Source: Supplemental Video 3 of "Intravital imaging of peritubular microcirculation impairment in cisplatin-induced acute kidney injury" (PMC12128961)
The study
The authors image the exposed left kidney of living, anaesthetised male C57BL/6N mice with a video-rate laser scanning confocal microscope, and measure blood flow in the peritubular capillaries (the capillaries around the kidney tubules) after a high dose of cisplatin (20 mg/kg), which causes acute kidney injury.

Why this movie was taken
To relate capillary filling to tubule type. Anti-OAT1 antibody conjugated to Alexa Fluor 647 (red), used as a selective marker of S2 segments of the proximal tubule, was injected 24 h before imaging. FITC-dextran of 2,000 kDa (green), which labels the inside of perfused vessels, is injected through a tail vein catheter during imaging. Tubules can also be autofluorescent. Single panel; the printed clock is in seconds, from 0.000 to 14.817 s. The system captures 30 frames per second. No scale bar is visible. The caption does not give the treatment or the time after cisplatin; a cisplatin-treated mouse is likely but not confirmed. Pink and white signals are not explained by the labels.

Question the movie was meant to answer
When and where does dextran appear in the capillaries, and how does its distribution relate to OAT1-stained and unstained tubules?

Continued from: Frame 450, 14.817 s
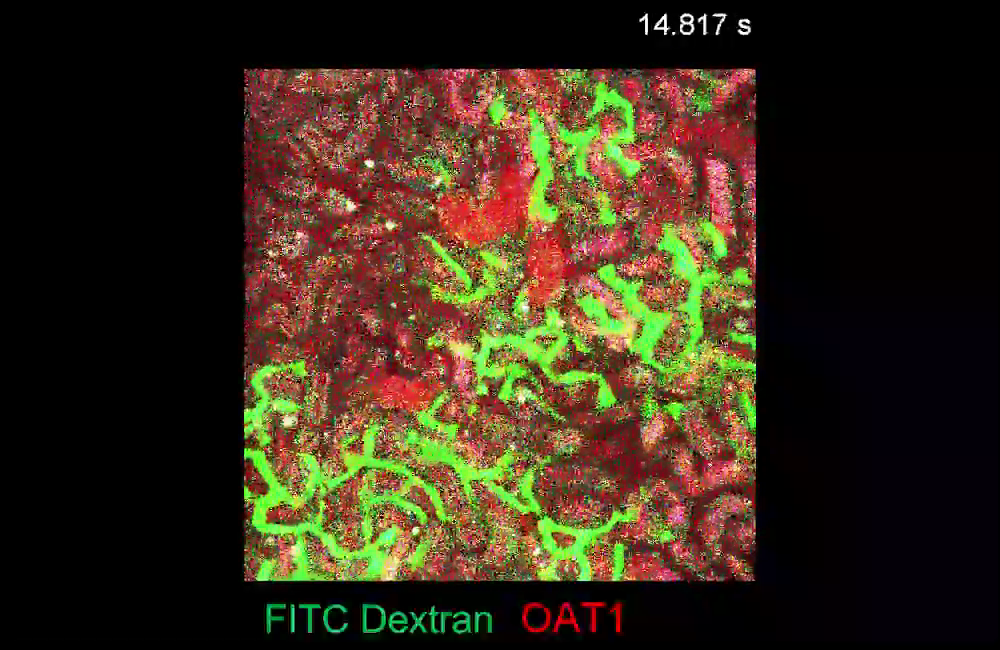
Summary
Peritubular capillaries receive plasma from efferent arterioles and exchange solutes with tubules across the basolateral side, where OAT1 normally resides (PMC3329484). Through 10.23 s, the kidney shifted slightly about every 0.6 s, probably with breathing, while label stayed with its structures and no dextran appeared. Dextran then arrived at about 10.5 s, almost together in a lower mesh and in the channel beside the moderately OAT1-labelled hairpin, and reached the upper vessels within about 0.6 s. Filling never levelled off: dextran covered about 9% of the field at 12.38 s, 13% at 12.97 s and 22% at 14.82 s. A small branch beyond the hairpin lit only around 14 s. Much of the cortex opposite the hairpin stayed dark. In the study's control recording, dextran spreads across the field and peaks about 2.3 s after it first appears, whereas 48–96 h after cisplatin filling is patchy and takes about 7–9 s. The filling here resembles the latter, which fits, but does not prove, a cisplatin-treated mouse. Some gaps were delays; the rest could be blocked vessels, slower supply or capillaries outside the optical section. Sharp vessel edges give no clear sign of leakage.

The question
The movie answers this partly. Timing is clear: dextran first appears at about 10.5 s, measured from the start of the recording because injection time is unknown, and new branches are still filling at the end. Location is clear too: separate groups fill around the lower concentric loops, the hairpin and some upper tubules. The relation to OAT1 is weak. Across 158 outlined tubules, OAT1-channel signal does not predict how much of a tubule's border carries dextran (rank correlation 0.03). Region does: about 5% of the border is filled in the dark quadrant against 34–37% elsewhere, although OAT1-channel signal there is similar to that of the well-filled lower loops. The authors' caption says perfusion was preserved around OAT1-stained tubules, presumed S2. Many stained loops do have filled neighbours, but so do weakly stained ones, so selective preservation is not shown here. Uncertain segment identity, autofluorescence, unknown treatment and early ending prevent a segment-specific conclusion.

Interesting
1. Nearby vessels fill about 3 s apart, while distant groups light almost together. Separate arteriolar supplies, longer paths or partial plugging by blood cells could explain this. The delay is clear; its cause is uncertain. Longer recordings, labelled leukocytes and red cells, and untreated controls would test it.

2. The hairpin channel's dextran signal broadens by about 60% after arrival and covers a strip that earlier carried tubular signal. It keeps broadening after its brightness reaches the display ceiling, and a neighbouring channel does the same. Display saturation with rising plasma label, or a vessel overlapping the tubule, therefore seems likelier than leakage or widening, with moderate confidence. Raw intensities, depth stacks and an independent endothelial label would separate them.

3. The three strongest OAT1 profiles are wide, two have a faint autofluorescent rim, and none fills with dextran, so they are probably tubules. They could be S2 cells with internalised antibody, or tubules holding label in a widened lumen; in the study's companion movie, some tubules retain a small filtered dextran for hours 96 h after cisplatin. Display clipping may hide a lumen, and a late-filling vein is not excluded. Isotype-control antibody, unsaturated depth stacks, and OAT1 and endothelial staining of the same field would test this.

